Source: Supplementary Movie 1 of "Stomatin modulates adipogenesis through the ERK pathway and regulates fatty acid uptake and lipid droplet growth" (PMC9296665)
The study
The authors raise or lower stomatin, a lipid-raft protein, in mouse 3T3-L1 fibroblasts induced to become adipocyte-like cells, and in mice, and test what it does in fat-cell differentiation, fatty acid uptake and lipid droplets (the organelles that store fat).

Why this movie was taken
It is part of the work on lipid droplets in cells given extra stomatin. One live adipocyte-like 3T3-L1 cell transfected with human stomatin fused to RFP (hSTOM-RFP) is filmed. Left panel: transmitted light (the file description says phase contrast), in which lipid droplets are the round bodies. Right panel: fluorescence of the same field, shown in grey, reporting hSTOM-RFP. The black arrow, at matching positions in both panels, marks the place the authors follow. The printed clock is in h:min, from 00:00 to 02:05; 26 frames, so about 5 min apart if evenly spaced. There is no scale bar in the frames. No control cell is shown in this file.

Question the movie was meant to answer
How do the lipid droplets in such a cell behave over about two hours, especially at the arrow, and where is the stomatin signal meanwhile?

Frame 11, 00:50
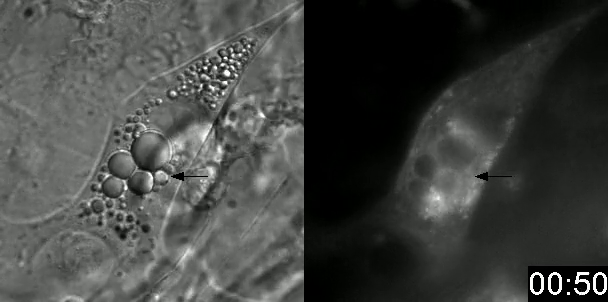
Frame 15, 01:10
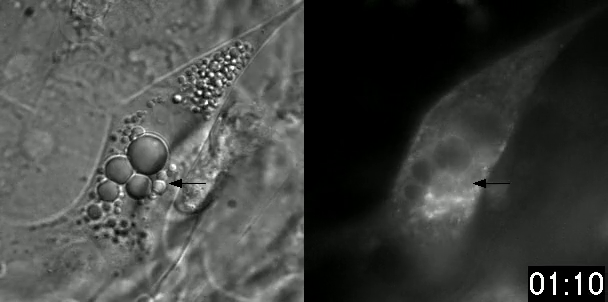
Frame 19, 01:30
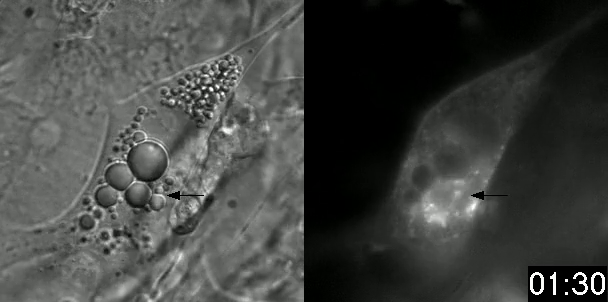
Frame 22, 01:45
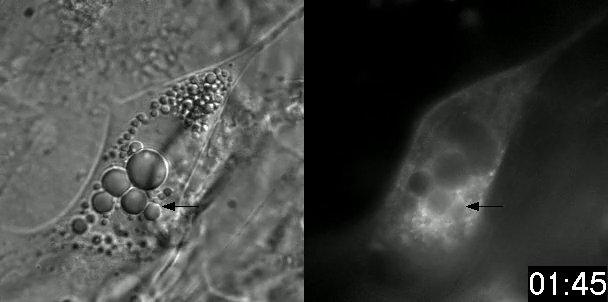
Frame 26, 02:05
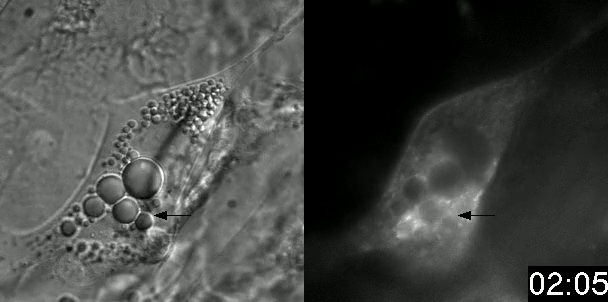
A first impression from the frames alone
A small docked droplet shrinks over about 30-40 min and disappears, rather than merging in one step. Seen: the companion is about two-thirds of the arrowed droplet's width at 01:15, about half at 01:30-01:35, a remnant at 01:45-01:50 and not visible from 01:55. A separate small dark droplet nearby keeps its size. Established: CIDE proteins drive slow small-to-large lipid transfer through contacts. Inference: the companion drains into the arrowed droplet. Its other contacts make the largest droplet a possible recipient. Local lipolysis, or uptake by the adjacent stomatin-bearing endosomes or lysosomes (microlipophagy), would also shrink it, and the arrowed droplet's small gain is close to the error from focus.

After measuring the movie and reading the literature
Small fat droplet seems to shrink against neighbours
In the one filmed fat-like cell, one 2-micrometre fat droplet pressed against larger ones looked gradually smaller over roughly half an hour, which fits the known slow passing of fat between touching droplets, but focus changes hide its end and where its fat went was not tested.

What cannot be tested comes first: there is one event, in one cell, in the paper's only movie, with no depth information, lipid dye or control cell. The cause of the change is therefore inferred, not shown.

The arrow marks a medium lipid droplet with a small companion wedged between it and the largest droplet. A small droplet sits there from the start, so contact probably lasts over an hour before anything obvious happens.

From about 01:10 the companion looks smaller. Fitted width goes from 9.1 px at 01:00 to 8.2 at 01:15, 6.2 at 01:40 and 5.4 at 01:45, about 1.9 to 1.1 um. Rim-to-rim distance falls from 10.8 to 7.1 px. One free droplet of similar size and two large droplets hold their size. Against this, four of the eleven fits failed, with readings that do not shrink, the rim distance is not monotonic, and a freer fit found no trend, though it also missed the droplet when it was plainly 9 px wide. Other docked small droplets could not be measured. I keep gradual in-plane shrinkage of this one droplet; its completion I do not keep. Between 01:45 and 01:55 the arrowed droplet flips from bright to dark, a dark body stays where the companion was, and a neighbouring small droplet is lost too.

Slow lipid transfer to a touching larger droplet is the likeliest reading, at about even odds. The inferred loss, about 4 um3 per hour, fits published net transfer. But the volumes do not balance: arrowed plus companion rises from 1862 to 2392 px3. The arrowed droplet's width follows its brightness overall (r = -0.91), suggesting focus, although part of its growth happens at steady brightness and could be real supply from elsewhere. The recipient is unidentified. Stomatin fluorescence is diffuse and decides nothing. Lipolysis and lysosomal uptake remain open.

The paper shows the end of this same event in Fig. 2d, with shrinking circles, and calls it fusion. Its Discussion mentions pressure-driven transport from smaller to larger droplets, without measuring this pair. Supplementary figure legends 1-8 do not show it. Progressive donor shrinkage until absorption is already described in brown pre-adipocytes and CIDEA-expressing 3T3-L1 cells, with rates for Cidec; stimulated coalescence is far quicker. What is left is a caution: the only filmed 'fusion' here looks gradual rather than sudden, in one droplet.

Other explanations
1. Depth or focus movement, for part or all of the shrinkage (about 35%; very likely a contributor after 01:45). For: rim lost in frames 17-18, contrast inversion of the arrowed droplet at 22-24, dark body left in place, neighbouring small droplet lost too, unbalanced volumes. Against: a recognisable, smaller rim in frames 19-22; the free droplet does not shrink, though it lies at its own depth.
2. Local lipolysis or microlipophagy (about 10%). For: bright stomatin signal near the gap in frames 19-23. Against: signal is diffuse across the perinuclear region and comes and goes. Neither process was tested.
3. One-step coalescence (about 5%). Against: several successive smaller sizes; stimulated coalescence in cells completes in about 100 s, which 5-min frames would show as one jump. A late merger of a remnant at 01:50-01:55 is not excluded.

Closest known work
Nearest: PMC4755750 (opened): donor droplets shrink slowly and progressively until absorbed, live in differentiating brown pre-adipocytes and in 3T3-L1 cells with CIDEA. Same visible process; differs in dye, z-stacks and CIDEA rather than stomatin. Nothing new in kind is left; only the reading of this paper's single 'fusion' event as gradual.
PMC9989828 (opened): Cidec small-to-large transfer with donor and acceptor volumes, exponential kinetics, minutes to hours; HeLa cells. PMC3009727 (opened): strict fusion criteria, false fusion in 2D, coalescence about 100 s, no fusion in control 3T3-L1 adipocytes. PMC3237475 (opened): FSP27 clustering then fusion. PMC5407891 (opened): phase-contrast movie of fusion in 3T3-L1. PMC6468517 (opened): review. Gong et al. 2011 known only as cited in these; not opened.

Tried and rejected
First fit run crashed on the overlaid arrow, redone with mask. Companion fits in frames 17, 18, 20, 23 and the large neighbour (24.7-32.1 px scatter) rejected as unreliable. Volume balance: not conserved, counts against a closed transfer to the arrowed droplet. Docked-droplet controls and freer companion fit: method failed its positive control, uninformative. RFP as evidence for stomatin action or lipophagy: rejected, widefield haze. One-step merging rejected for the main change.

